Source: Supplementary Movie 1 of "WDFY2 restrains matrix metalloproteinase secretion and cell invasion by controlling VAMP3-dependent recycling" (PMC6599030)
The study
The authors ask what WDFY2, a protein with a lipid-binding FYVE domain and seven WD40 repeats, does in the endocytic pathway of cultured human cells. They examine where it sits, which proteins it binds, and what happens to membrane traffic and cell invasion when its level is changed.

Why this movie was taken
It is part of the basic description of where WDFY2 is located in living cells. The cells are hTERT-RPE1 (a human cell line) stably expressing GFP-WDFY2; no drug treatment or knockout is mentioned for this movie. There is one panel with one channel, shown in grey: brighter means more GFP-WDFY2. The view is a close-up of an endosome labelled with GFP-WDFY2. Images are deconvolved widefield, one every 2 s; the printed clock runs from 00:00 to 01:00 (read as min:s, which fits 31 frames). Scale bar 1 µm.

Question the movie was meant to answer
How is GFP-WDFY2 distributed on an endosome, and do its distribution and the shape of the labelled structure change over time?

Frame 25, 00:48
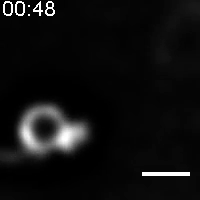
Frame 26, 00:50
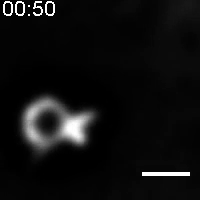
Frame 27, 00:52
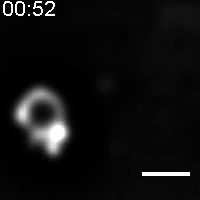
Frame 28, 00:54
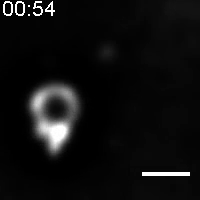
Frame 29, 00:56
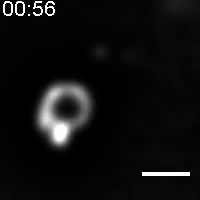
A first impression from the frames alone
Possible carrier release from the forked tubule: a faint spot moves away on a path that traces back to the lost prong tip. Seen: at 00:50 the bud has a thin, tapered prong, and by 00:52 the prong is gone. A faint spot is then about 0.6 µm from the prong's former tip. By 00:54 it has moved roughly another 0.7 µm in a similar outward direction and is brighter, and it barely moves by 00:56. By-eye estimate: both steps give about 0.3 to 0.35 µm/s, so the spot is about where a carrier leaving the prong at steady speed would be. The notes treated the spot as of unknown origin and preferred recoil. Established: motor-driven endosomal carriers move at such speeds, and tubule fission can finish within one 2 s interval. Inference: this is one of the best fission candidates in a movie otherwise dominated by recoil. The weak point is that the spot is much dimmer than the prong, so most WDFY2 would have to recoil, dissociate or leave focus. A carrier entering the focal plane would look the same.

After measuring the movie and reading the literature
Fork prong vanishes; nearby dim spot's origin unproven
In one endosome, one prong of a forked bud disappears within 2 s while the whole endosome turns by about 48 degrees, and a dim spot appears nearby, but this movie cannot show whether the prong was released as that spot or was drawn back into the bud.

This rests on one event in one endosome, and the decisive test, seeing whether the membrane broke between 00:50 and 00:52, cannot be run on one channel, one plane and 2 s frames.

At 00:50 the GFP-WDFY2 bud has two tips. The endosome then turns 48° clockwise (image correlation 0.95, versus 0.56 unturned). The lower tip is found where this turn predicts, at 72° against 74°; the upper prong is not found at its predicted 38°. So the first reader was right that the prong is lost, but missed the turn that moves the rest of the bud away. Turns of at least 40° occur in 3 of 30 gaps.

A dim spot appears 0.66 µm from the old tip, moves 0.67 µm more, then 0.14 µm. The reader's speeds are confirmed. Its path passes 0.20 µm from the tip, which random placements did in 1-2% of trials; the event was chosen before that estimate, so it is only a guide. Only 2 of the previous 14 frames had a free spot, which also favours a link.

Other measurements speak against one. The spot heads 43-60° off the prong's axis, stalls, and may come back; two spots are present at the end, so its identity is uncertain. A second faint spot appears in the same frame. Light lost at the prong's expected place is matched in size by gains on the bud, although the largest gain is on its far side. The total light change is smaller than normal jitter. A faint spot could also have been hidden at 00:50: injected spots near the prong were missed, 3 of 5 positions passing.

The source paper makes release from such tubules familiar. In Movie 5 a tubule beads and breaks into bright pieces (Fig. 4d). A supplementary series shows a VAMP3 vesicle leaving with little visible WDFY2; this removes dimness as an argument against release. Clear release was seen in 1 of 5 opened movies, probable in 1 more. Movie 1's event is not described in the parts I read.

Inference: prong drawn back with an unrelated spot, about 60%; release, about 30%; tilt out of focus, about 10%. The cause is untested. Fast volumes with VAMP3 would decide. The nearest known work is the source paper itself; at best this would be another instance of a known process.

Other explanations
1. Carrier release from the prong (about 30%). For: timing, matched 0.33 and 0.34 µm/s, path near the tip, prong really lost after correcting for the turn. Supplementary Fig. 4 shows a VAMP3 vesicle leaving an endosome with little visible WDFY2, so a dim WDFY2 spot is not evidence against release. Against: off-axis heading, stall, possible return. In Movie 5 released pieces keep much WDFY2: peaks 150 and 114 against 221 for the body, 96k of about 120k lost; that is one event at another display scale.
2. Prong tilts out of focus (about 10%). For: single plane, turning object. Against: rim stays sharp; no light loss beyond jitter, a weak test.
3. Display or file artefact: no evidence. Background shift 26 to 27 is zero, correlation 0.82. An axial focus change is not excluded. The deconvolution halo can hide a spot next to the prong in f26.

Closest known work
Nearest: PMC6599030 (opened), the source: carriers leave WDFY2 tubules (Fig. 4d, Movie 5) and a VAMP3 vesicle with little visible WDFY2 leaves an endosome (supplement page 8). Same cell type and protein; differs in a second marker and visible continuity. Left as new: at most, that one prong of a fork might be released while the endosome turns; not shown.
PMC9274145 (opened, passages): bud fission in COS-7 at 2 s intervals in pre-fission, fission and post-fission frames; two markers, late endosomes.
PMC3091875 (opened, passages): transferrin tubules pinch off at the root from EGF-positive vacuoles; cargo labelled.
PMC8325962 (opened, passages): 2xFYVE(WDFY2)-labelled dynamic tubules in RPE-1 and JIP4; no such spot in passages read.
PMC5179261 (opened, passages): tubule counting, no relevant event.
PMC11304332 (abstract only): endosome rotational motion by nanoparticle probe.

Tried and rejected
Light balance: 7.0k change below 9.0k SD, saturation rising. Both tips surviving after a 78° turn: dropped, one tip found in f27. Dimness as evidence against release: dropped after supplement page 8. Tracking after f29: ambiguous. Chance estimate: post hoc, kept only as a guide. Movies 4, 6, 8, 9, 10 and 12 not opened (limit of five).

